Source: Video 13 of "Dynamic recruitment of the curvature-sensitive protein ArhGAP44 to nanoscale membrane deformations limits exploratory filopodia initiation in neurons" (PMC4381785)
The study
The authors use cultured rat hippocampal neurons to study how ArhGAP44, a GTPase-activating protein for Rac and Cdc42 with an N-BAR domain (a type of domain reported to bind inward-curved membrane), relates to actin and plasma membrane shape along dendrites.

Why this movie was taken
To provoke membrane shape changes artificially along a dendritic shaft. A neuron (DIV11) carries membrane-anchored Lyn-FRB and CFP-FKBP-Tiam1; rapamycin (100 nM) joins FRB to FKBP and brings Tiam1, a Rac activator, to the plasma membrane. Blue: FKBP-Tiam1. Red: the isolated ArhGAP44 N-BAR domain (YFP-tagged). Green: a cytosolic reference (mCherry), for judging whether red exceeds what cell volume alone would give. These are display colours; overlap gives mixed colours. Single merged panel, spinning disc confocal, live. One frame every 15 s, printed clock 0 to 165 sec; whether 0 sec is the moment of rapamycin addition is not stated. Scale bar 2 µm.

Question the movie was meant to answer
How does the cell edge change shape over time, and where is the N-BAR domain relative to the cytosolic reference as it does?

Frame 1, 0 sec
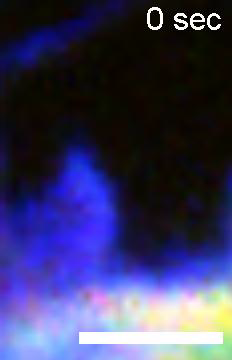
A dendrite's outline reflects a balance between actin polymerization pushing the membrane outward and the tension and contractility that resist it. Rac-GTP promotes branched actin assembly through WAVE and Arp2/3. Tiam1 loads Rac with GTP, and GAPs such as ArhGAP44 switch it off. Here rapamycin tethers Tiam1 to Lyn-anchored FRB, forcing Rac activation at the plasma membrane so that the edge deforms. The isolated N-BAR domain lacks the GAP domain, so it can test whether membrane binding alone draws the protein to inward-bending sites; only enrichment over cytosolic mCherry would count.

At 0 sec the shaft holds all three proteins, with patches at its border where N-BAR appears relatively strong. A broad-based, tapering protrusion already reaches nearly 2 µm from the shaft. It is rich in Tiam1 but has little detectable mCherry or N-BAR, as expected of a thin, membrane-dominated sheet with little cytoplasm. Tiam1 also fringes the neighbouring shaft edge, consistent with membrane recruitment, and labels a separate slender process whose origin lies out of view. Rac-driven spreading may therefore be under way, but a single frame cannot distinguish it from a pre-existing protrusion. The protrusion's flank shows no clear N-BAR accumulation yet.

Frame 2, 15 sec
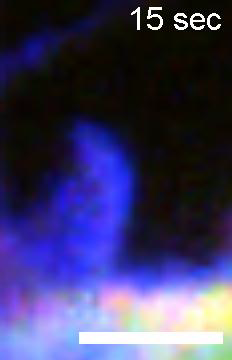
The protrusion is actively remodelling, gaining membrane on one side while giving it up on the other. In 15 s its tip advances about 0.3 µm and one flank bulges outward about 0.2 µm, while the opposite shoulder withdraws, so a broad triangle becomes a narrower, curved lobe. This speed, roughly 1 µm/min, fits actin-driven protrusion. Rac-stimulated branched actin is probably pushing the advancing flank, while the retreating shoulder has lost that support or is being pulled in by tension or contractility.

Tiam1 is densest along the advancing flank, where local Rac activation would favour growth, but a thicker or folded membrane there would also look brighter. The mCherry reference remains barely detectable in the lobe, still consistent with little cytoplasm. N-BAR shows no clear enrichment along the retreating shoulder; a faint hint near its base is too weak to interpret. The N-BAR-rich patches remain at the shaft border.

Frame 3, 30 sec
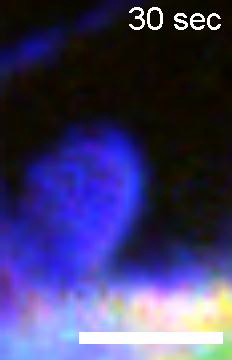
The protrusion now spreads sideways instead of lengthening. Its tip holds nearly level, but the side that had withdrawn pushes back out by about 0.5 µm in 15 s, roughly twice the earlier speed, so the narrow lobe becomes a rounded fan. The earlier retreat was therefore temporary, as in a ruffling lamella whose edge alternates between actin-driven advance and withdrawal. A folded sheet flopping open or tilting into the focal plane could look similar.

Tiam1 stays densest along the opposite flank, which bulges only about 0.15-0.2 µm further, while the fast-growing side is dimmer and mottled. This weakens the earlier link between Tiam1 density and growth; local actin supply, adhesion or membrane tension probably matters too.

Below that bulge, the flank draws in slightly toward the base, creating an inward bend near the shaft. N-BAR faintly follows the Tiam1-dense flank down to this bend, but mCherry follows it too and reaches slightly further out, so the line probably reflects thicker or folded membrane and cytoplasm rather than N-BAR enrichment.

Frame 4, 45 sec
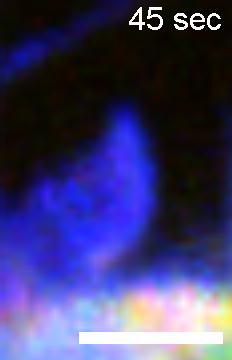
The protrusion loses its fan shape again as the edge between its tip and the less Tiam1-rich side pulls back roughly 0.4 µm. The Tiam1-dense flank meanwhile bulges about 0.2 µm outward, and its tip extends about 0.3 µm into a point. The sideways spread at 30 sec was therefore short-lived. Growth again coincides with dense Tiam1, partly restoring the link that the last interval weakened. Rac-driven actin assembly probably sustains this flank while poorly supported or weakly adherent membrane collapses, although a sheet folding onto the flank could also brighten and sharpen it.

As the flank bulges, the inward bend where it meets the shaft becomes more pronounced. A small pale violet-pink patch is now clearer there, suggesting local N-BAR signal along with Tiam1. This is the best hint so far of N-BAR at an inward bend, but its paleness implies some mCherry too, so thicker cytoplasm or blur from the nearby shaft could contribute. Enrichment remains tentative unless the patch persists.

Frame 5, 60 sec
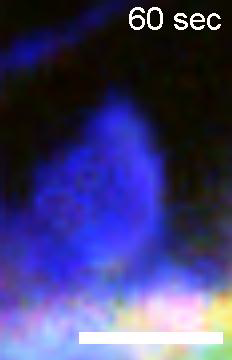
The protrusion refills on its less Tiam1-rich side: the edge that had just collapsed pushes back out by about 0.2-0.4 µm, and the pointed sheet broadens into a leaf shape. This second swing from retreat to regrowth supports a ruffling edge, probably with bursts of branched actin assembly competing with membrane tension and retrograde pull, though a flap tilting in and out of focus remains possible. The tip gains about 0.15 µm, while the Tiam1-dense flank creeps out about 0.1 µm along its middle. Fastest growth has again left the densest Tiam1, so Tiam1 amount alone does not set edge speed.

At the base, dim Tiam1-bearing membrane moves out by about 0.25 µm and partly fills the inward bend, making it less sharp. The N-BAR patch seen there at 45 sec has faded, and mCherry now slightly outweighs it just inside the base. That weakens the earlier hint of enrichment, although N-BAR could also have dispersed as the bend relaxed.

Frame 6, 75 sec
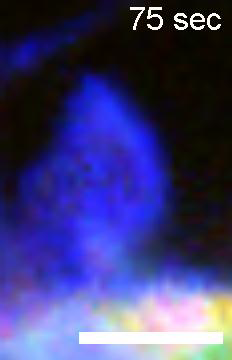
The protrusion now lengthens as well as widens, and its less Tiam1-rich side advances for a second consecutive interval instead of collapsing, breaking the earlier alternation. The tip rises about 0.4 µm, its largest gain so far, and shifts about 0.4 µm toward that side, whose edge moves out about 0.2-0.35 µm. The Tiam1-dense flank barely moves near its top and bulges only about 0.1 µm along its middle, leaving a tall, leaning lobe. Rac-driven actin assembly is probably outpacing retraction at the tip and on the growing side, though part of the sideways shift could come from the flap leaning over. Dense Tiam1 still lines the slower flank, so its amount again fails to predict edge speed.

Below the bulge, the flank draws in by about 0.1-0.2 µm and the inward bend deepens again. N-BAR rises in the neck as at 45 sec, but mCherry rises there almost equally. The signal also lies inside the neck rather than along the bent edge, so gathered cytoplasm explains it at least as well as selective N-BAR enrichment.

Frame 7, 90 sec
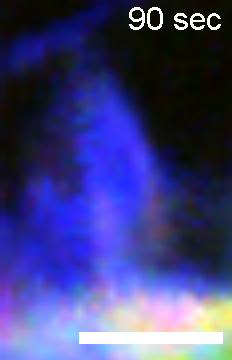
The protrusion switches from spreading to thinning and retreat. On the less Tiam1-rich side, which had advanced for two intervals, the Tiam1-bright edge draws back about 0.15-0.4 µm, leaving an inward notch above a surviving lower shoulder. Dim Tiam1 membrane still spans the notch and extends beyond the tip, so the sheet there has mostly thinned or left focus rather than fully withdrawn. The Tiam1-dense flank retreats only about 0.1 µm, and the tip stays nearly level but dims. With both sides losing ground, a simple sideways swing fits poorly; probably actin support is failing and tension or contractility is pulling membrane inward. The dense Tiam1 core persists, so Tiam1 presence does not prevent retraction. Beyond that flank, a dim Tiam1-bearing sheet appears where the space had been nearly empty, showing that membrane is arriving there while the lobe recedes.

N-BAR now traces a thin line along the Tiam1-dense flank, including its outward-bulging part, and continues into a faint patch on the inward-bent lower flank; a second streak rises from the neck. mCherry shows both features almost as strongly. The line is therefore not confined to inward curvature and could mark a fold or thicker rim, leaving enrichment unproven.

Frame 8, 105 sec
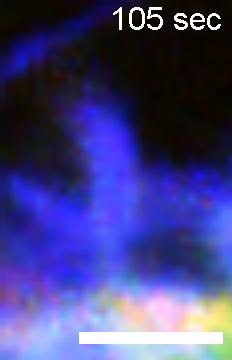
The protrusion redistributes membrane: its original lobe thins while the Tiam1-bearing membrane beside it strengthens. The tip withdraws about 0.3 µm and the Tiam1-dense flank about 0.2 µm near the top, leaving a curved column. On the notched side the dim membrane that still bridged the notch largely clears, while the surviving lower shoulder extends about 0.4-0.5 µm into a finger, so withdrawal is local rather than general.

Beyond the opposite flank, the sheet that was barely detectable at 90 sec brightens about threefold, largely in place, and spans over 1 µm to the edge of the view, leaving a dark gap above the shaft. Because a dim sheet already lay there, rapid growth out of the column is not needed: membrane probably thickened, spread in from the neighbouring side, or swung into focus. Stronger mCherry at its far end suggests a thicker neighbouring protrusion carrying some cytoplasm.

N-BAR at the bent flank falls by more than half as Tiam1 membrane fills that site, while mCherry falls less. N-BAR may have left as the inward bend was lost, but one dim, brief signal cannot establish this; the tiny N-BAR spot in the new sheet is equally inconclusive.

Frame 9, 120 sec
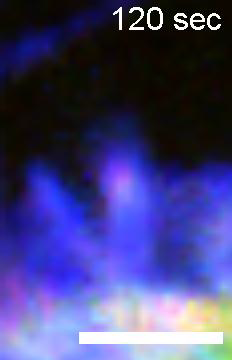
The original protrusion collapses quickly along its length, and N-BAR becomes visible near its retreating end. Its bright tip withdraws about 0.6 µm in 15 s, the fastest tip movement so far, leaving only faint Tiam1-bearing membrane beyond it. The column also shifts about 0.2 µm toward the neighbouring sheet. Actin support has probably failed there while tension or contractility pulls membrane back, although a tip folding out of focus could add to the apparent speed.

Just behind the tip, near the middle of the column, N-BAR forms a compact bright patch, its clearest signal yet inside the protrusion. Relative to mCherry it is about 1.5 times as strong as in the rest of the protrusion. mCherry also peaks here, about 0.1 µm nearer the shaft, so gathered cytoplasm or folded membrane contributes. The patch does not trace a resolved inward bend, so curvature binding remains tentative.

Elsewhere, the finger swings upright, its tip moving about 0.3 µm toward the column while rising only about 0.1 µm. Tiam1 membrane fills the gap beneath the neighbouring sheet, joining it to the shaft, so retraction remains local.

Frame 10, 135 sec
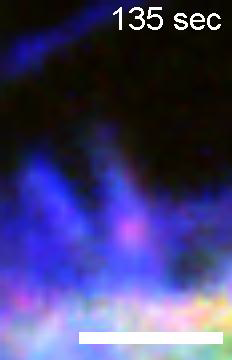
The protrusion continues to withdraw as N-BAR becomes more concentrated inside it. Its upper column thins to a leaning spike, with the flank facing the neighbouring sheet drawing in about 0.3-0.4 µm; the sheet's edge also falls back about 0.4 µm. Actin support is probably failing on both sides of this bend, while the finger beyond the notch thickens, so Rac-driven spreading persists locally.

The N-BAR patch now lies about 0.7 µm closer to the shaft and is brighter. If it is the same patch, it moved at about 3 µm/min, plausible for rearward transport with collapsing membrane; a new accumulation is equally possible. mCherry, which had its own peak at 120 sec, is now only slightly raised below the patch, and N-BAR is about twice as strong relative to mCherry as in typical protrusion membrane. Cytoplasm alone therefore does not explain it, but its interior position could reflect an unresolved fold or internalized membrane.

A faint N-BAR fringe also lies about 0.1 µm outside the mCherry edge on the withdrawn, inward-curving flank. This fits curvature binding, but mCherry was the outer signal while this flank advanced, from 15 to 75 sec. Such a reversal is expected if N-BAR is recorded slightly before mCherry, so the fringe may simply show where the edge was a moment earlier.

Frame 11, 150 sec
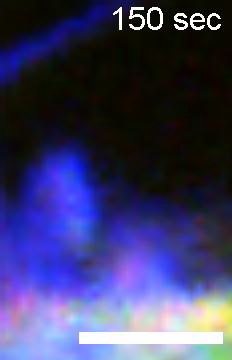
The original protrusion has now largely collapsed toward the shaft. Its Tiam1-rich spike disappears over about 0.8 µm in 15 s, even faster than the tip retreat at 120 sec, leaving a low, dim mound. The neighbouring sheet also fades, so actin support has probably been lost across both, letting tension or retrograde pull bring thin membrane home, though some could have folded out of focus. The finger beyond the notch instead broadens and shifts about 0.3 µm toward the vacated space, so Tiam1-bearing membrane can still spread locally. mCherry gathers inside the finger while N-BAR stays weaker there, so cytoplasm can accumulate without a matching N-BAR patch.

The N-BAR patch lies about 0.5 µm nearer the shaft, at the mound's base. Three successive positions, each closer to the shaft, favour one structure carried inward with collapsing membrane, although separate accumulations remain possible. N-BAR still exceeds mCherry there, about as much as at 120 sec but less than at 135 sec, and signal from the nearby shaft adds to both. The N-BAR fringe seen on the bent flank vanishes along with that flank, which fits either brief, shape-dependent binding or an edge displaced between colour exposures.

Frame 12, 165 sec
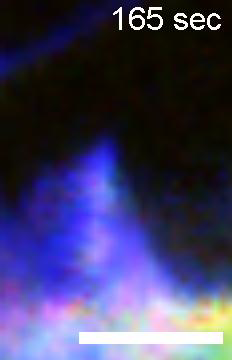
The surviving finger sweeps into the space left by the collapsed protrusion and joins its remnant. Its tip shifts about 0.5 µm sideways and rises only about 0.1 µm, while Tiam1-bearing membrane fills the intervening gap and the side left behind thins. This forms a tapered peak with a flared base. Rac-driven actin assembly is probably favouring the leading flank, although a flap tilting over or folding onto the remnant would look similar.

The N-BAR patch merges into mixed signal near the shaft and can no longer be followed as a separate structure. Inside the peak, N-BAR and mCherry brighten together in two patches along its axis, in nearly the same proportion as in ordinary protrusion membrane, so gathered cytoplasm or overlapping membrane explains them without N-BAR enrichment. No distinct N-BAR fringe marks the curved flank, where mCherry instead reaches slightly further out. The movie thus ends with ongoing remodelling and a brief, interior N-BAR excess, without proving curvature binding.

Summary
Rapamycin ties Tiam1 to the dendrite's plasma membrane, where it should load Rac with GTP and drive branched actin assembly against membrane tension and contractility. The Tiam1-rich protrusion is thin, with little mCherry, and behaves like a ruffling lamella. From 0 to 75 sec it lengthened from nearly 2 to about 3 µm, gaining most in the last interval, while the less Tiam1-rich side withdrew and regrew (15 to 60 sec). At 90 sec that side thinned and drew back into a notch, leaving a shoulder that became a finger by 105 sec. A neighbouring Tiam1-bearing sheet, faint at 90 sec, brightened about threefold at 105 sec as the original lobe thinned. The lobe's bright tip fell about 0.6 µm by 120 sec and the lobe had largely collapsed by 150 sec; by 165 sec the finger had joined its remnant. N-BAR was most evident during this collapse, as a patch inside the retracting column. Actin, Rac activity and force were not imaged, so their roles are inferred. Folding or focus changes may contribute to some movements.

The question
The movie answers partly. The edge's shape change is clear: net growth with side-to-side ruffling (0 to 75 sec), then notching and collapse (90 to 150 sec), while the finger persists and finally sweeps inward (165 sec). N-BAR's position is less certain. Relative to mCherry, the interior patch is about 1.5, 2 and 1.5 times typical protrusion membrane at 120, 135 and 150 sec; nothing else in the protrusion shows so large an excess. It lies inside the column, not along a resolved inward bend. In the neck (45 and 75 sec), along the flank (90 sec) and in the final peak (165 sec), mCherry rises nearly as much. The N-BAR fringe on the withdrawn flank at 135 sec is the arrangement expected of curvature binding, but mCherry was the outer signal while that flank advanced, so sequential colour exposures could produce both. The relative display scaling of the colours is unknown, and one site cannot establish curvature-selective enrichment.

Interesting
1. N-BAR signal occupied successive positions closer to the shaft from 120 to 150 sec. It may ride inward on collapsing, folded membrane or an internalized vesicle. Moderately sure of the path, unsure of its identity. Test: faster volumetric imaging with simultaneous colours, an inert membrane marker, an endocytic marker and a curvature-binding mutant.

2. Tiam1 density did not predict edge speed: the dimmer side often moved faster, and the dense core persisted at 90 sec during retraction. Adhesion, actin supply or tension may limit growth. Fairly sure of the mismatch, though membrane thickness affects brightness. Test: image a Rac activity sensor, actin and an adhesion marker, normalizing Tiam1 to a membrane marker.

3. The neighbouring sheet strengthened as the original lobe thinned (90 to 105 sec), and the finger outlasted both. Protrusions may compete for actin or membrane, or be coupled through tension. Low confidence from one site. Test: correlate many neighbouring edges, then stop one by local Rac inhibition or change tension.

